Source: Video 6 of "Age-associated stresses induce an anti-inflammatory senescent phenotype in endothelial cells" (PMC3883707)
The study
The authors expose cultured human umbilical vein endothelial cells (HUVECs) to stresses linked to ageing (oxidative stress, altered flow, low oxygen) and examine, cell by cell, senescence and the response to the inflammatory signal TNFα.

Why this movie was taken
It tests neutrophil interaction with endothelial cells under flow after shear treatment. HUVECs in an Ibidi channel slide had 24 h of flow at 4 dyne/cm2 (caption; the main text gives 2 dyne/cm2 for 48 h for related experiments), then 5 ng/ml TNFα for 5 h. Purified human neutrophils were then flowed across the monolayer; methods give 4 dyne/cm2 during filming. Single transmitted-light view, no fluorescent marker. The red outline marks a cell the authors identify as senescent. Taken at 1 frame per second, 81 frames. Scale bar 100 µm.

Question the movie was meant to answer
How do flowing neutrophils behave on the outlined cell, compared with the cells around it?

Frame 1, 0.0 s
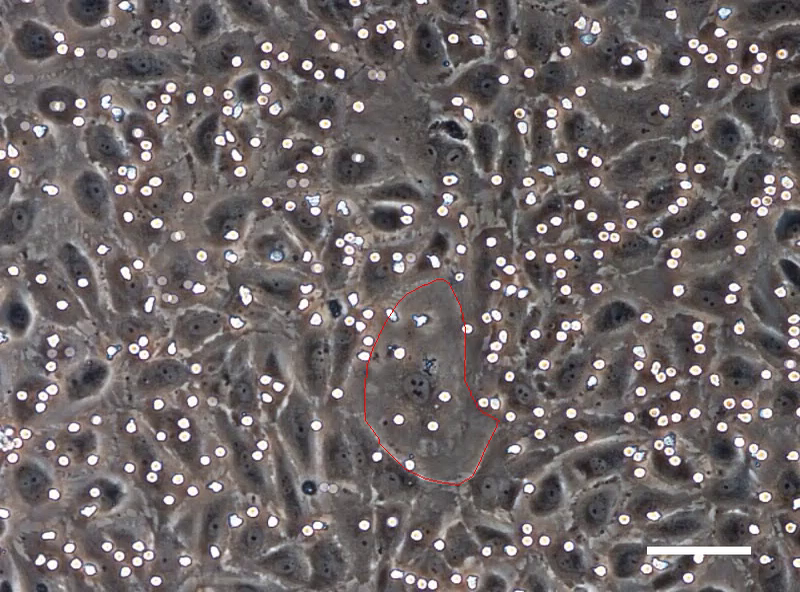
A TNFα-activated endothelial monolayer is holding many neutrophils against flow. In other work, TNFα makes endothelial cells display E-selectin, ICAM-1, VCAM-1 and chemokines. Selectins catch neutrophils and let them roll, chemokines activate their β2 integrins, and the integrins lock onto ICAM-1, so the cells arrest, spread, crawl and may cross the junctions. The movie asks whether a senescent endothelial cell supports these steps as its neighbours do.

Recruitment is already well under way. Most neutrophils are round and phase-bright, as expected of cells sitting on the apical surface, while some are irregular and have probably arrested and begun to polarise. A few appear as faint paired discs, probably moving cells caught at two positions by frame blending, so capture and rolling may be continuing alongside adhesion.

The outlined cell is very large, nearly 200 µm long, and spread so thin that it gives little contrast around a nucleus with prominent nucleoli, which fits a senescent shape. Its neighbours are smaller and thicker. It holds only about half a dozen bright neutrophils, mostly round, and looks sparser per area than much of the monolayer, though its size complicates a per-cell comparison. One frame cannot tell rolling cells from arrested ones; that needs tracking.

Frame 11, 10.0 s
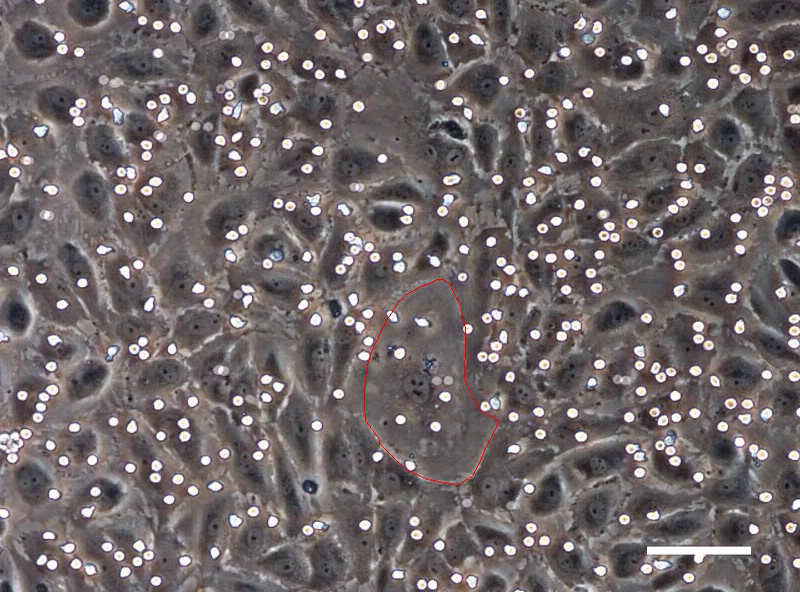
The monolayer now shows rolling and arrest at the same time, and the paired discs prove to be rolling neutrophils. One upstream of the outlined cell travels about 55 µm downstream in 10 s, while another nearby covers only about 25 µm. Speeds of a few µm/s are far below free flow and fit selectin bonds forming at the front and breaking at the rear, probably on E-selectin. The hold is reversible: another neutrophil on a neighbour sits still, lets go, jumps roughly 60 µm and stops again, so stationary does not always mean stably arrested.

The outlined cell captures neutrophils directly. One appears mid-cell at 1 s with no slow approach, as if tethered from fast flow, then rolls off the downstream border and stops against an attached neutrophil just beyond it by 5 s. A second appears beside the nucleus at 7 s, almost halts until 9 s and is rolling again at 10 s. The half-dozen residents stay within a few µm despite the flow, and the irregular one elongates, suggesting integrin-mediated arrest and polarisation. Low occupancy therefore does not mean an inability to capture, but neither newcomer has stopped for long here.

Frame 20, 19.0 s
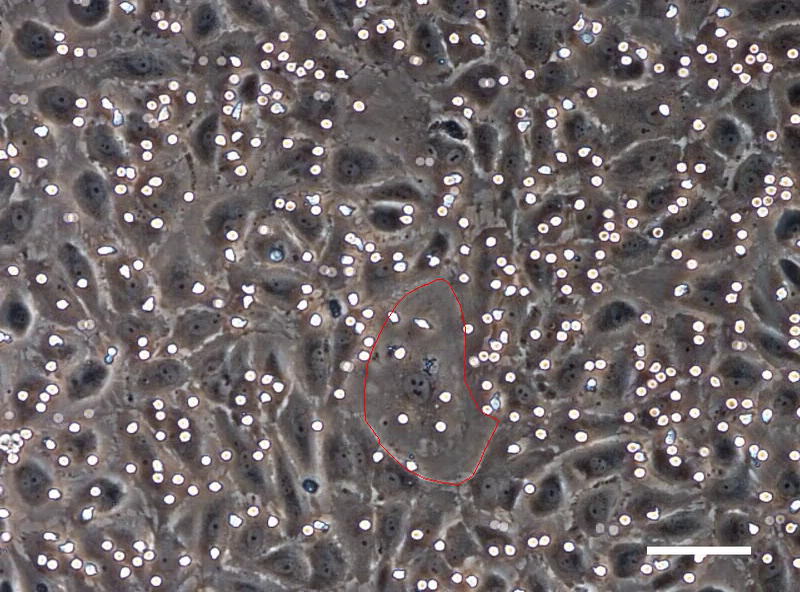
Capture on the outlined cell is proving uneven: its residents hold, yet newly rolling neutrophils pass over it. The neutrophil last seen beside the nucleus reaches the downstream border within about 3 s, then stops just beyond it, on or near the neighbouring cell. Another is tethered mid-cell at 11 s, again with no slow approach, and by 14 s has rolled off a little further along the same border to draw up beside two neutrophils already attached there. This could mean stronger selectin or ICAM-1 binding on the neighbour, contact with attached neutrophils, or changed near-wall flow where a thin cell meets thicker ones; a few passages cannot decide.

Most residents stay put, while one creeps about 6 µm downstream, so firm adhesion is still supported.

Elsewhere, rolling is stop-and-go. One neutrophil upstream covers roughly 60 µm in steps between 12 and 19 s, at around 9 µm/s, and nears an attached cell; another creeps before breaking away. Brief long streaks mark untethered neutrophils travelling much faster, confirming that the rolling cells are being braked by the endothelium.

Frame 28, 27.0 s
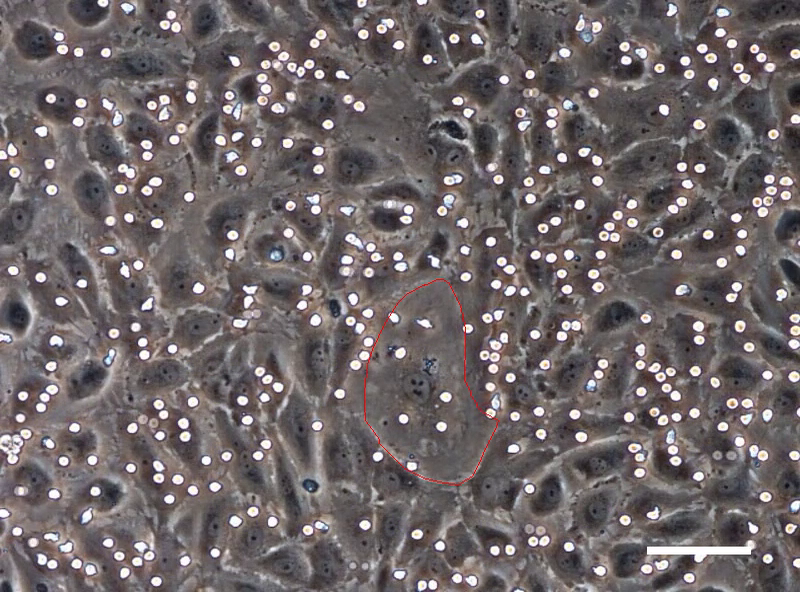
The monolayer is sorting neutrophils into stable and reversible attachments. Those on the outlined cell behave as firmly arrested: all the same residents remain, shifting only 1-3 µm in 8 s under flow, probably on integrin bonds. No new neutrophil settles there, but few reach it. One approaching its upstream border creeps only about 9 µm and stops short, beside an attached neutrophil. Low occupancy may therefore partly reflect supply rather than weaker adhesion. Just beyond the downstream border, the recent arrival has apparently moved a little further into the small attached group.

Neighbouring cells still brake rolling neutrophils to different degrees. One rolls steadily at about 5 µm/s, as expected when selectin bonds form and break at similar rates; another slows as it covers about 24 µm. A third halts for about 3 s beside an attached, irregular neutrophil, then moves again, so contact with adherent neutrophils may add temporary drag without securing arrest. No transmigration is evident.

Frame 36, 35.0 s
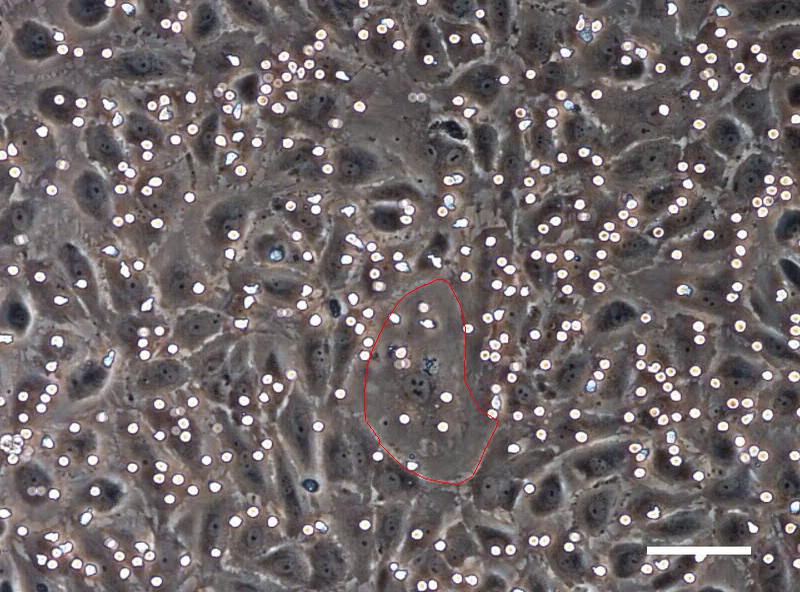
The outlined cell is still catching neutrophils. One crosses its upstream border and covers about 40 µm between 32 and 33 s, then nearly stops some 15 µm from the irregular resident, well to the side of the nucleus, shifting only about 2 µm in the next 2 s. Selectin bonds, perhaps joined by activated integrins, probably supply this brake, but so short a hold could be a pause. A second is the neutrophil that had stopped short at the border; it has now rolled about 43 µm, at roughly 6-7 µm/s, to lie beside another resident. This surface therefore supports slow rolling and at least brief holding. The older residents barely shift, though the irregular one moves a few µm and becomes more compact, suggesting that it is still remodelling its shape.

Reversible attachment continues on neighbours. One held neutrophil releases around 30 s and rolls about 70 µm across a thinly spread, unoutlined cell, reaching about 21 µm/s between 32 and 33 s before slowing again. Such a burst fits a moment with few selectin bonds. That surface is also sparsely occupied, so low density is not unique to the outlined cell.

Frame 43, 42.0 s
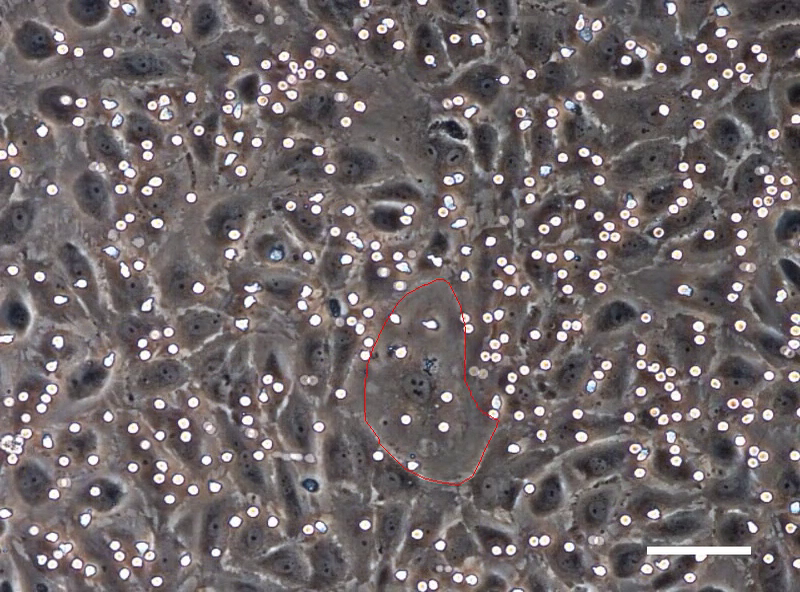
The outlined cell slows its two new neutrophils but does not arrest either within its interior. The one that had nearly stopped was only pausing: by 38 s it has rolled about 40 µm to the downstream border, where it lodges beside an attached neutrophil, drifting only a few µm by 42 s. The second passes the nucleus and leaves across the same border, slowing gradually from roughly 15 to 8 µm/s. Its braking starts on the outlined cell and continues smoothly onto the neighbour, so this neighbour does not appear abruptly stickier. Selectin bonds probably supply the drag, without enough integrin engagement to stop the cell.

The older residents stay firmly held, so this endothelial cell still sustains arrest once established. On the thin, unoutlined cell, a rolling neutrophil likewise slows to a creep near attached cells. Stopping beside adherent neutrophils therefore recurs on both surfaces; cell-cell contact, local adhesion molecules or disturbed near-wall flow could each contribute.

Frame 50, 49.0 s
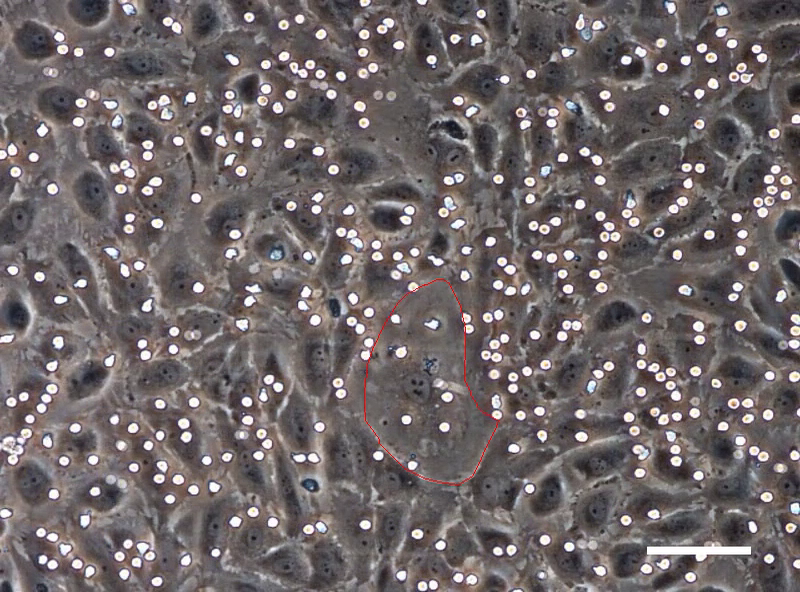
The monolayer is again turning rolling into near-stops mainly where neutrophils already sit, but a neighbour can also stop cells at once. About 50 µm upstream of the outlined cell, two neutrophils that swept in at 41-42 s are stationary side by side by 43 s, one already elongated, and both hold to 49 s; rapid integrin arrest is likely. The neutrophil that left the outlined cell gains only about 15 µm more on the neighbour and now rests near attached cells. A slow roller covers about 28 µm and draws up beside a held neutrophil upstream. Contact or shared sticky patches could explain this; dense packing also makes some chance neighbours likely.

The outlined cell's residents remain fixed, so established adhesion still withstands flow. A newcomer first streaks across its upstream half at 47 s and is just past the nucleus at 49 s, part disc and part streak. That fits fast motion with brief tethering, probably by selectins, but blending prevents a firm call on arrest.

Elsewhere, a crowded upstream group loosens: three neutrophils let go within about a second at 43 s, roll some 30-45 µm and pull up by 47-48 s, near the upstream edge of the thin, unoutlined cell or just short of it. Passing fast cells or a shared weak patch could have freed them together.

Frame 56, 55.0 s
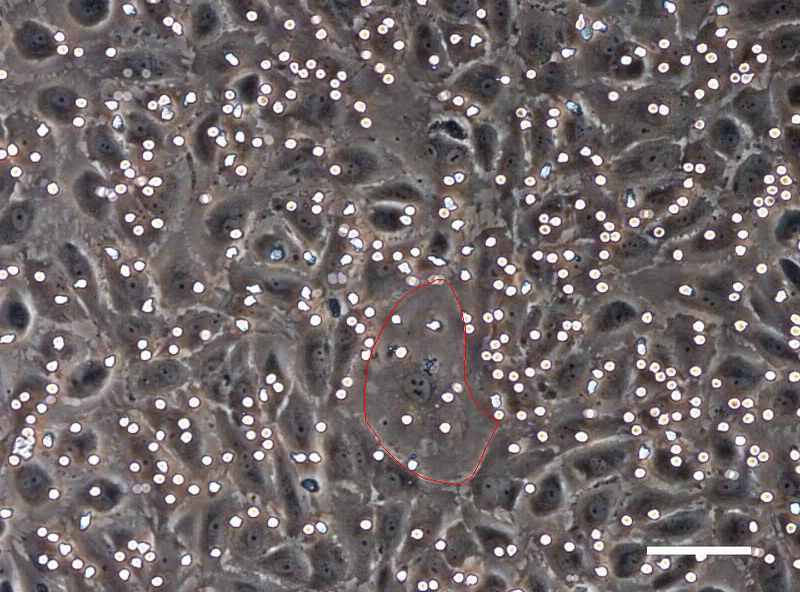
The outlined cell has now braked a fast newcomer in its interior. The neutrophil that streaked in at 47 s gains only about 15-20 µm over these 6 s and sits close to a resident, just downstream of the nucleus. It is still slightly doubled, so it is probably creeping on selectin bonds rather than locked by integrins; it must stay put longer to count as arrest. The residents move no more than about 2 µm. Another neutrophil is just rolling onto the upstream tip.

The surroundings remain equally mixed. The neutrophil on the thin, unoutlined cell rolls about 60 µm, reaching about 18 µm/s, then brakes almost to a stop near an attached neutrophil by 54-55 s. Another rolls some 60 µm over neighbours upstream of the outlined cell and slows toward the end. A long-held neutrophil on a sparsely occupied neighbour lets go at about 54 s and drifts some 10 µm, so release is not peculiar to the outlined cell. Far upstream, a tight clump of neutrophils breaks its hold at 50-52 s, slides about 10 µm as one body and sticks again. Its members therefore cling to each other as well as to the endothelium, and their shared bonds can reform under flow.

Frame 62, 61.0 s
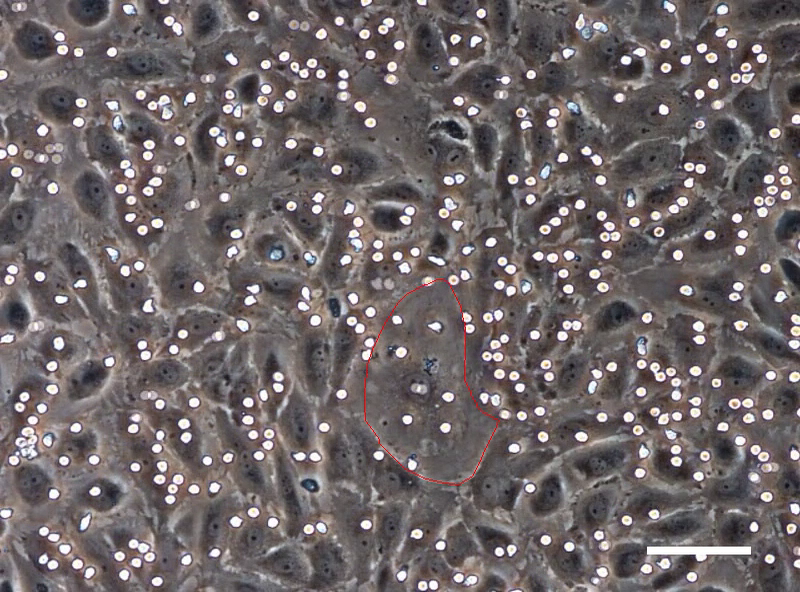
The outlined cell has slowed its newcomer without securing arrest. That neutrophil creeps past its neighbouring resident, then breaks into a jump of about 20 µm and is among the attached cells at the downstream border by 58 s, where it stays. Meanwhile another crosses the upstream side. It is the slow roller that had drawn up beside a held neutrophil just upstream and sat there for about 10 s; it lets go at 57 s and rolls some 65 µm, slowing from about 20 to 5 µm/s, to lie over the nucleus, still doubled and therefore moving. Selectin bonds probably provide drag in both cases, with too little integrin binding to stop them. The residents barely shift, so arrest made earlier remains secure.

The thin, unoutlined cell is also holding only briefly: its roller gains about 15 µm, pauses around 57-59 s, then creeps on, while another follows at about 4 µm/s. Near the outlined cell, a roller accelerates from roughly 5 to 10 µm/s towards its upstream border, perhaps as it forms fewer bonds or leaves the crowded patch. Weak retention is therefore not exclusive to the outlined cell.

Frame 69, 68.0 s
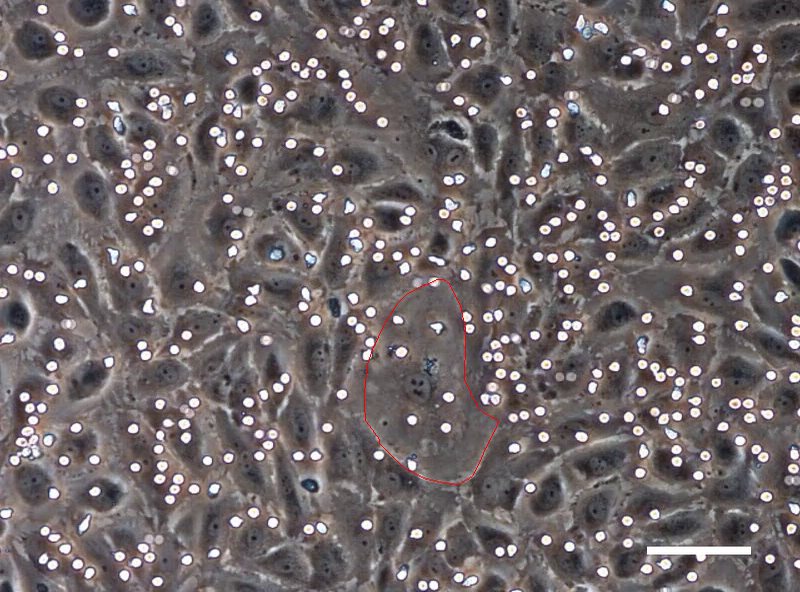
The outlined cell again slows a rolling neutrophil without retaining it. The one over the nucleus at 61 s rolls about 65 µm to the downstream border, at roughly 10 µm/s, and by 66-68 s it is among the neutrophils already attached there. Weak, rapidly broken selectin bonds would explain braking without arrest. The older residents stay fixed apart from one that creeps about 4 µm, so integrin adhesion made earlier probably still holds.

The upstream tip shows both directions of this balance. A held neutrophil beside it lets go at about 62-63 s, rolls some 30 µm over the neighbour and slows near attached cells. The roller that was accelerating towards this border instead decelerates to a creep behind another neutrophil at the tip, so its speed-up was temporary.

Elsewhere, a roller crosses about 65 µm of neighbouring endothelium before slowing near an attached group. Braking at occupied sites thus recurs on and off the outlined cell, and release is common to both.

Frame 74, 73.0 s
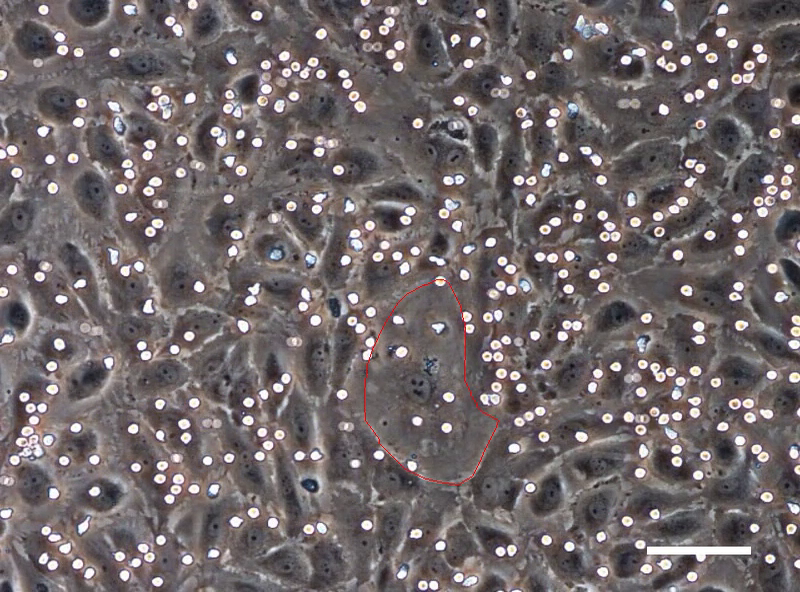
The outlined cell gets almost no new traffic in its interior over these 5 s, so its low occupancy partly reflects limited supply in this interval. Most residents hold, but the round one lying to the side of the nucleus drifts about 5 µm with the flow. It is the one I saw creep at 68 s, so that attachment is slipping rather than locked. At the upstream tip a neutrophil edges only about 5 µm, a hold strong enough to nearly stop it at the border, whereas the one that had crept up behind it lets go at 68-69 s and is gone from the surface. Two neighbours on one border can thus differ in how firmly they are bound. Newcomers also appear just upstream, one close to an attached neutrophil.

The neighbours show more exchange. A neutrophil at the edge of an attached group detaches at about 69 s and rolls some 35 µm onto sparsely occupied endothelium in steps, nearly pausing at 70 s, as expected if selectin bonds break and reform in bursts. Another slows from about 20 to 10 µm/s without stopping. A third, upstream of the outlined cell, rolls steadily near 5 µm/s. Braking without arrest is thus common beyond the outlined cell.

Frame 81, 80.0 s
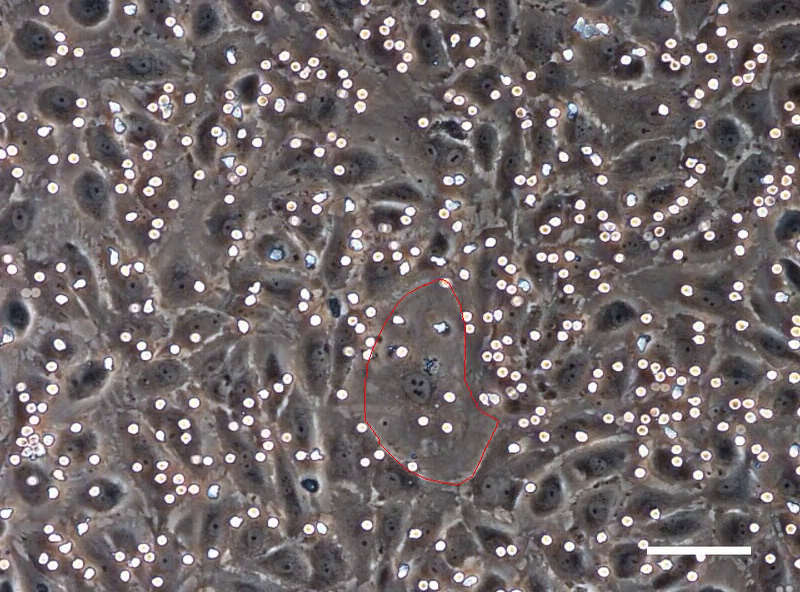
The monolayer ends the movie still capturing and releasing neutrophils. On the thinly spread, unoutlined endothelium, a neutrophil streaks in at 74-75 s and becomes a distinct disc by 76 s. By 80 s two neutrophils sit close together there, one still creeping, so sparse endothelium can slow fast cells within seconds, probably through selectins. Upstream of the outlined cell, a held neutrophil releases near 79 s.

The outlined cell receives no clear newcomer in its interior. One neutrophil rolls about 50 µm toward its upstream border, while another gains roughly 10-15 µm and is creeping beside that border. Most residents hold, but the slipping one beside the nucleus advances another 5 µm, and the neutrophil at the tip another 4-5 µm.

Across this movie, the outlined cell slows neutrophils and keeps every long-standing one, but none of the seven newcomers followed across it arrests in its interior; they stop at or just beyond its downstream border. Weak conversion of rolling to arrest is therefore likely on this cell. Some equally large areas of neighbouring endothelium also gain few lasting neutrophils, so one cell cannot tie this to senescence.

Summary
TNFα-activated endothelium recruits neutrophils in steps. In other work, selectins tether cells and let them roll, and ICAM-1 promotes their arrest under shear (PMC6345733); chemokine-activated β2 integrins bind that ICAM-1. None of these molecules is visible here. From 0 s the monolayer already holds about 350 neutrophils while others roll at roughly 4-20 µm/s, pause and release. This exchange continues throughout, with no clear transmigration.

The outlined cell is large and thin. It holds seven neutrophils at 0 s, two of them at its borders, and all seven are still there at 80 s. Two round ones have slipped downstream about 14 and 24 µm and the irregular one about 20 µm; the other four moved less than 4 µm. It also brakes newcomers repeatedly. Three are tethered mid-cell at 1, 7 and 11 s with no slow approach, two roll on or pause at 30-38 s, and two more cross at 47-58 and 57-67 s. All seven move on and stop at or just beyond the downstream border.

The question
The movie answers in large part for this one cell. Neutrophils tether, roll and pause on it, and established ones withstand flow, but newcomers do not convert to arrest in its interior. It carries about half the density of the rest of the field (4-5 versus 8-9 neutrophils per 10,000 µm²), fewer than almost any other area of its size. No newcomer held for 10 s or more in its interior, and one lodged on its downstream border; areas of the same size elsewhere typically gained about six, though about one in ten gained no more than one. On a neighbour about 50 µm upstream, two fast neutrophils stopped at once at 42-43 s. Neighbours also release cells, traffic over the outlined cell was uneven, and senescence is not reported in these frames, so the cause stays open. In a companion movie of a dense monolayer, a second outlined cell is also nearly empty while rollers cross it; in another, of a sparse culture whose treatment I do not know, the outlined area is crowded.

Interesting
First, neutrophils often slow or stop beside attached ones, and most newcomers leaving the outlined cell do so. A clump far upstream, already tight at 0 s, slides about 10 µm as one body at 50-52 s and sticks again, so neutrophils there cling to each other. Stopping could reflect neutrophil-neutrophil capture, shared adhesive patches or altered flow. The pattern is moderately certain, the cause unknown. Compare stopping sites with density-matched random positions, then block PSGL-1 or L-selectin.

Second, a thin, unoutlined endothelial cell stays sparse in its middle and lets rollers cross, although neutrophils gather near its upstream edge from 47 s. Spreading itself may lower ligand density or change near-wall flow. Confidence is low. Measure cell area, E-selectin, ICAM-1 and senescence-associated β-galactosidase in the same cells, with tracking.

Third, residents of one endothelial cell differ: some hold, two round ones slip, and the irregular one changes shape as it moves, perhaps crawling. The displacements are fairly certain; crawling is only probable because it follows the flow. Film longer, stop or reverse flow, and block LFA-1 and Mac-1 separately.

